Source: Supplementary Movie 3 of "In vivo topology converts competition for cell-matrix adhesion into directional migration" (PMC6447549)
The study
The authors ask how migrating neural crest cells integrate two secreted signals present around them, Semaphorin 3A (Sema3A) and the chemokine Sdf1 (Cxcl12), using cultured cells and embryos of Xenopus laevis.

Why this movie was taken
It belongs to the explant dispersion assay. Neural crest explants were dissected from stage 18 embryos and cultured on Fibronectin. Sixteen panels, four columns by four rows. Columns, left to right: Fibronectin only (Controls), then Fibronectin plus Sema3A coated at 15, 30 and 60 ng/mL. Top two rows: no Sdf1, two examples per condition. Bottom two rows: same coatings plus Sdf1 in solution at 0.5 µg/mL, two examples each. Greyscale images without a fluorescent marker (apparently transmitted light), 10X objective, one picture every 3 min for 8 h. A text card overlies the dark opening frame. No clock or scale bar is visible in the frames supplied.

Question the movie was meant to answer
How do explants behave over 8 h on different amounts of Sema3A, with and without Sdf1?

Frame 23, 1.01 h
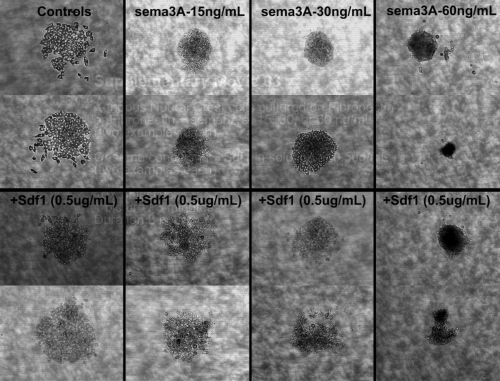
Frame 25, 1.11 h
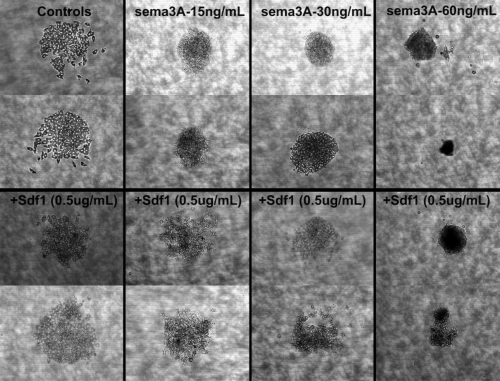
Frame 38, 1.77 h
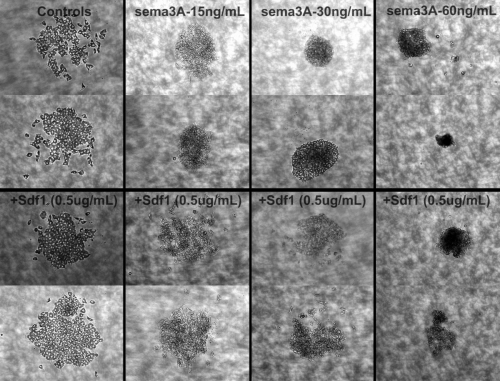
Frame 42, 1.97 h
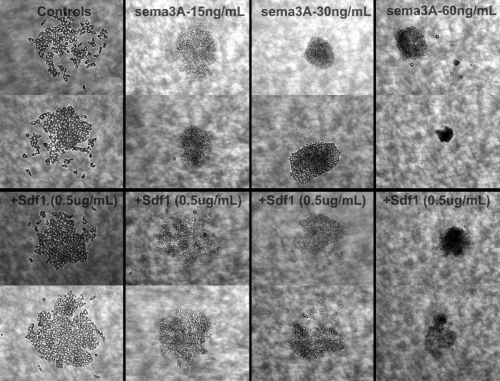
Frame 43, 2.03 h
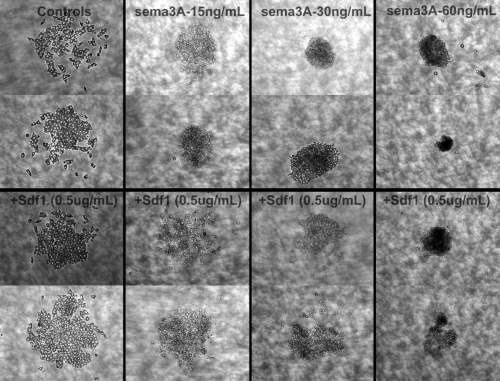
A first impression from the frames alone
Neural crest on Sema3A spreads first, then pulls back into a dense ball. Seen: the 15 ng/mL explant turns paler, broader and loose at its lower margin from about 1.4 to 2.8 h. It then narrows, leaves groups behind and becomes a small, dark, sharply bounded mass by 5-6.4 h. The larger 60 ng/mL cluster is also paler around 2.3-3.4 h and darker and rounder by 6 h. Known: cell aggregates can wet or dewet a surface as grip and contractile cohesion shift. Inference: Sema3A may act here as a delayed or cumulative brake that makes an initially spread tissue dewet, more than as a block to attachment. Cell-made cohesion such as N-cadherin contacts or C3a co-attraction could also strengthen with time. Focus changes contribute to the paleness, but narrowing with groups left behind is harder to attribute to focus.

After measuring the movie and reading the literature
Neural crest tissue spreads, then balls up
On the repellent Sema3A, 3 of 12 pieces of frog neural crest first spread out and then shrank over hours into a thicker, darker mass; the cause is untested, and similar shrinking also occurred in one piece given Sdf1 and in part of one piece without Sema3A.

Limits first. The cause was not tested: no height, myosin, cadherin or adhesion over time is in these movies. Two checks went against a Sema3A-specific, Sdf1-prevented process. One explant on 30 ng/mL Sema3A with Sdf1 retracted by 51% at constant integrated density, leaving cells behind, then partly re-spread. And a remnant in a Fibronectin-only explant condensed to a dark mass, its whole footprint missing my rule by a hair.

What is seen is sound. On 15 ng/mL Sema3A, the first explant flattened and then reversed. Its footprint, traced from cell motion and not darkness, rose from 1781 px at 1.3 h to 2525 px at 2.4 h and fell to 1043 px at 6.4 h, at all eight settings tried. Integrated optical density stayed near-constant (602, 593, 544) while mean density more than doubled from the peak. Thinning then thickening of roughly the same tissue is the simplest reading; focus is not, because the static background stayed correlated. Small groups stayed behind.

I then applied one rule to every explant in four movies. Among 12 Sema3A explants without Sdf1 in Movies 2 and 3, five pass and three survive inspection: this one and two in Movie 2, at 30 and 60 ng/mL. At 15 ng/mL it is one of four. The suggested parallel in the larger 60 ng/mL cluster fails because the cluster leaves the panel. Fibronectin alone gives 0 of 4, Sdf1 conditions 0 of 8, Sema3F 0 of 4; in Movie 12 one of three passes unverified and two grow throughout. The groups are small and the rule was set after the first case.

The best account is that cohesion and contraction compete with substrate grip, so a weakly attached sheet can retract late. The paper supplies supporting parts: a 3 h delay at low dose, normal attachment but less dispersal at 15 ng/mL (Fig. 7k), easier wash-off (Supp. Fig. 5). A time-dependent rise of cohesion in any crest remnant explains the two contrary cases as well. The paper does not describe the reversal in what I read, and its hourly boxes hide it (Fig. 3c). Related papers cover failure to disperse, co-attraction and wetting in other cells. It is a modest new case of a known kind. The test is height and footprint of many explants, with myosin or cadherin blocked at 2.5 h.

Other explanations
1. Cohesion rises with time in any crest remnant (N-cadherin, C3a co-attraction), Sema3A only slowing dispersal: about 30%. For: Fibronectin-only condensation and retraction with Sdf1; co-attraction draws cells back. Against: cells left behind do not rejoin by 8 h. The movie cannot separate this from the best explanation.
2. Mixed tissue with a non-crest remnant: about 6%. For: varies between explants. Against: nearly the whole 15 ng/mL explant condenses.
3. Passive detachment alone: about 3%. The paper reports detachment; the body changes shape and moves about 19 px up between 1.3 and 7.8 h, so drift of a loose piece is not fully excluded.
4. Focus or display artefact: about 1%. Background correlation and motion-based area argue against it.

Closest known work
Nearest: PMC6447549 (the source, opened): same system; delayed loss of dispersion, detachment, loss of large focal adhesions, rescue by Sdf1 and Mn2+. Left as new: the within-explant reversal (3 of 12) with integrated density kept. PMC8714065 (passages opened): Xenopus crest on 60 ng/mL Sema3A cannot disperse, Piezo1 loss rescues; no reversal in the passages read. PMC3272547 (passages opened): C3a co-attraction keeps crest cohesive; no Sema3A. PMC12442610 (passages opened): active wetting of cancer spheroids; spreading, not retraction. PMC2913244: search entry only. Primary papers on tissue dewetting, known to me from the field, were not retrieved.

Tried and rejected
Fixed-threshold texture masks failed; Otsu on texture worked for few panels; temporal-variance masks fail at panel jumps, which were excluded or median-filtered.
Against my reading: 9 of 12 Sema3A explants lack the full sequence; 15 ng/mL explant 2 rises only 3% and falls 27%; both 15 ng/mL explants in Movie 2 break up; 30 ng/mL explant 1 (Movie 3) and explant 2 (Movie 2) only shrink; 30 ng/mL explant 2 (Movie 3) leaves the panel; Movie 4 is 0 of 4; integrated density is not always constant (+17% in Movie 2 30 ng/mL 1, -19% in 60 ng/mL 2). With Sdf1, the 30 ng/mL explant 2 kept a dense core (minimum 0.24-0.29 late). Claims withdrawn: Sdf1 prevents condensation; Sema3F repeats it; condensation needs Sema3A. The rule was set after seeing the first case, so the count is descriptive.

